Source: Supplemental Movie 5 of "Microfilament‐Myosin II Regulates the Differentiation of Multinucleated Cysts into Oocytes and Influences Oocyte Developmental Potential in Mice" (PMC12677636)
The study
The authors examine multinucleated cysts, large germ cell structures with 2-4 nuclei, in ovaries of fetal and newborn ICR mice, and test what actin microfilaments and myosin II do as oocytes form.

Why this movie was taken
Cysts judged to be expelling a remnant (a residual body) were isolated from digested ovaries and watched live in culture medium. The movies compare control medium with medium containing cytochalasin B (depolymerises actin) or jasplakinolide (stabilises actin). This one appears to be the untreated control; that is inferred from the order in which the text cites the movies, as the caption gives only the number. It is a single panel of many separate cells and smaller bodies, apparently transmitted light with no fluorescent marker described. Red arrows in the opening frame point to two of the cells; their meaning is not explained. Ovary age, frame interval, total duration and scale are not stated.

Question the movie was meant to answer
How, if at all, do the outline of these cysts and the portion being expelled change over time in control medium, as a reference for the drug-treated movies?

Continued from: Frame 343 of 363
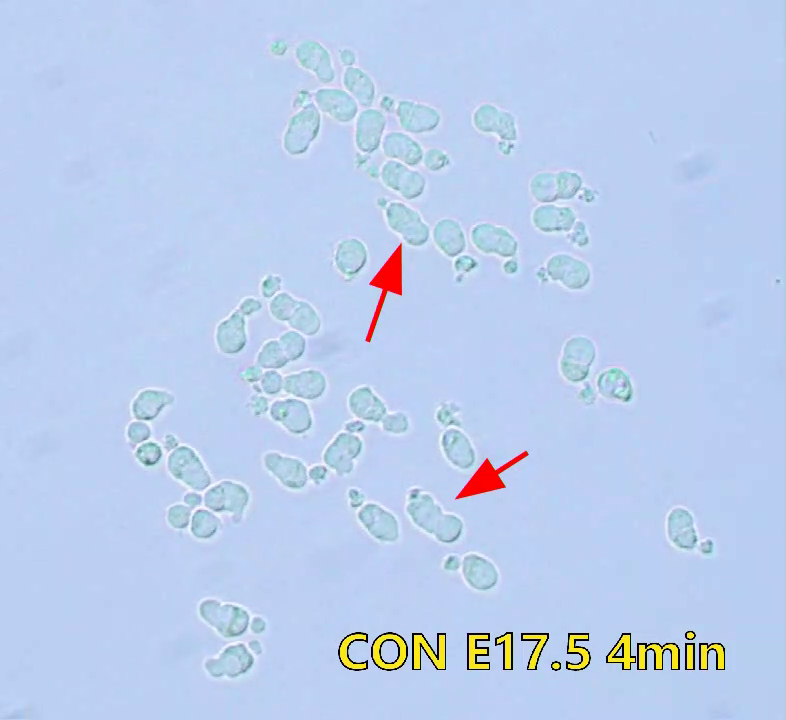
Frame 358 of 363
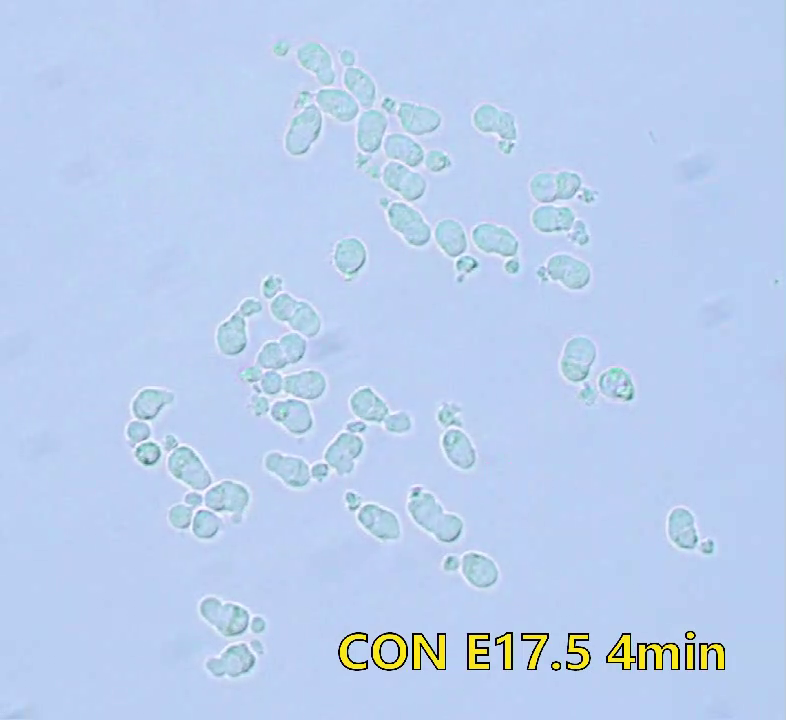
The cysts mostly hold the shapes they had reached, with no release. The two-part cyst at the top of the central group keeps its rounded lobes and broad neck, the cyst below it keeps its notch, and the large lower-left cell keeps its thin tail and small knob. The isolated round cell keeps the bump at its base. The two cysts that carried arrows (now removed) also keep their waists. If actomyosin bands shaped these necks, they are now maintaining tension or shortening too slowly to see, although a stable junction between two adherent cells would also stay put.

This stretch of the control therefore shows slow, unsynchronised lobe formation in some cysts, with their attached bodies still in place. That makes a useful baseline: if the drug-treated cysts fail to narrow or lose their waists, actin remodelling would be implicated. This movie alone shows neither actin dependence nor completed expulsion.

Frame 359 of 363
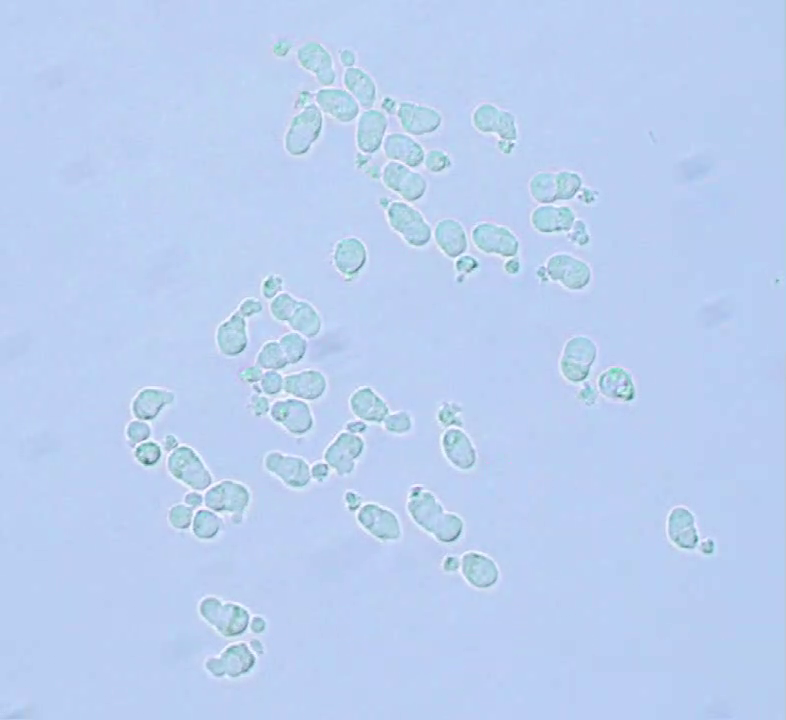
The cysts do not visibly change across this single step; only the label disappears. The deeply waisted cyst keeps its neck and end knob, the ovoid cyst beside it keeps its ragged, many-pointed body, and the two-part cyst next to the mottled round cell keeps its internal boundary and side notches. No neck snaps and no remnant comes free, so whatever supports these shapes, whether cortical actomyosin under tension, a stable junction or adhesion between two cells, is still holding.

The same "4min" label stayed on both before and after the cut, which fits a description of the recording better than a clock. If it does give the recording length, narrowing that is visible within minutes but unfinished would suit slow cortical remodelling, though that timing remains a guess.

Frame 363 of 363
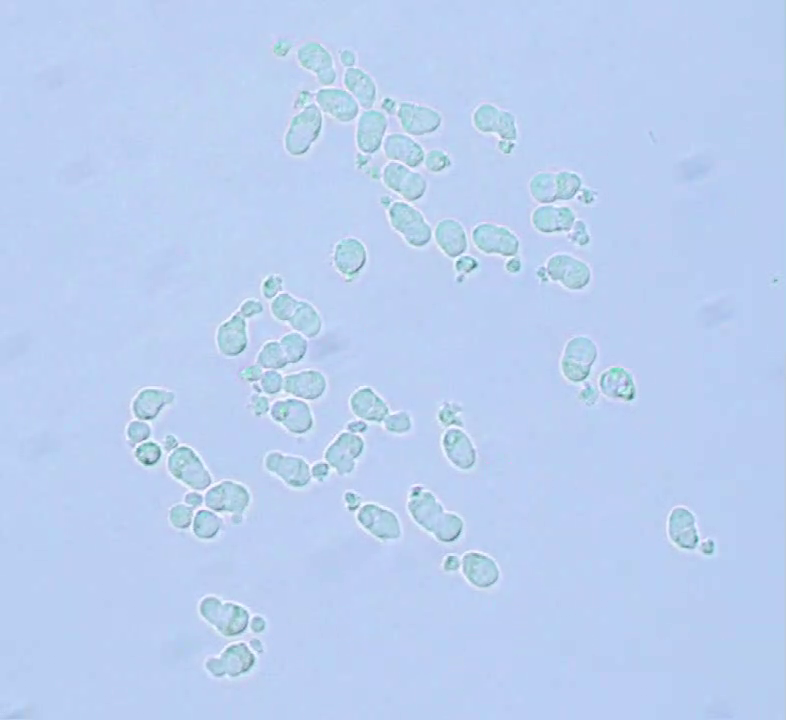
The cysts end the recording without visible change over these last frames: necks, lobes and attached bodies all persist, and no remnant is released. The two-part cyst at the top of the central group keeps both lobes joined at a broad neck, the cyst below it keeps its notch, and the deeply waisted cyst keeps its end knob. The isolated round cell keeps its bump at the base. Any actomyosin band at these necks is therefore holding rather than visibly closing, though stable adhesion between two cells would look the same.

The cysts now closely resemble their forms in the opening frame, from the tapering hooked cyst to the blunt end of the two-lobed one, and their positions nearly match too. The part after the cut therefore leads into the part before it, and the two segments seem to be joined in swapped order. Read that way, each cyst is seen once, in one progression from ragged or tapered outlines to lobes and necks, with surface activity in some small bodies and no completed expulsion of a lobe. Whether the narrowing depends on actin must come from the drug-treated movies, and whether a lobe is a remnant from nuclear and membrane markers.

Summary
The cysts remodel their outlines slowly and out of step, probably through tension in an actin and myosin II cortex, though no marker shows it. The movie seems to be two segments joined in swapped order. At frame 363 the cysts nearly match frame 1, not frame 181, and their slow shared drift runs on in one direction if frames 182–363 come first and 1–181 follow. A real relaxation at the cut is therefore unlikely, and each cyst is seen once.

In that order, several cysts begin ragged or tapered (182, 228), gain small lobes (297, 363, 1), and form rounder lobes across clearer necks (101, largely held at 181). In the two-lobed cyst left of the deeply waisted one, the length-to-width ratio rises from about 1.6 to 2.0 while its outlined area varies by less than a tenth. Its new lobe is smooth and grows until it is the larger part, while the grainier rest shrinks, so material probably moves across the neck. The lowest cyst also grows a lobe, until its two lobes are similar in size. The deeply waisted cyst keeps its waist and knob throughout. No lobe clearly detaches. The "4min" label probably gives the recording length, so exact times are unknown.

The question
The movie answers this partly. In control medium, some cysts change from ragged or tapered to distinctly lobed (compare frames 182, 228, 297, 363, 1, then 101), while others, including both arrowed cysts, largely keep their waists. The hooked cyst rounds its body and turns a blunt point into a distinct, growing knob (182, 1, 57, 181). Small attached bodies mostly stay beside their cysts, and new small knobs appear on the isolated round cell (by 343), the large lower-left cell (by 343) and one cyst of the upper cluster (by 101). No expulsion of a lobe is completed. This is a useful baseline for drug-treated cysts, but the order depends on my reading of the cut at 181–182. Without nuclear or membrane markers, a lobe could be a remnant, the portion to be kept, or an adhering cell. Actin dependence is not tested here.

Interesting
1. Lobes seem to grow at the expense of the rest of the cyst as necks form, so cortical tension may push cytoplasm across the neck and not only tighten a ring. The smooth lobe may then be the part that is kept and the grainy part the remnant. Confidence is moderate for the shape change and low for the mechanism and for which part is kept. Imaging live actin and myosin II reporters with membrane and nuclear dyes, and laser-cutting the neck or lobe cortex, would test it.

2. Narrowing may be reversible. The cyst at the top of the central group has a deep cleft at frame 228, a shallower one at 297, a clearer one again at 363, and a more ovoid outline at 101. Rotation could mimic this, so confidence is low. Three-dimensional imaging of immobilised cysts would separate the two.

3. A smooth round cell in the lower-left cluster (182–358) becomes grainy and lumpy (57, 101, 147), which could mean blebbing in a living remnant or fragmentation in a dying cell. Both are plausible: other work finds germ-cell blebbing that needs myosin II, at an earlier stage, and groups of germ cells degenerating together around this age (PMC13226715). Confidence is high that its surface changes and low on cause. Annexin V, caspase and viability reporters, with a myosin II inhibitor, would help.

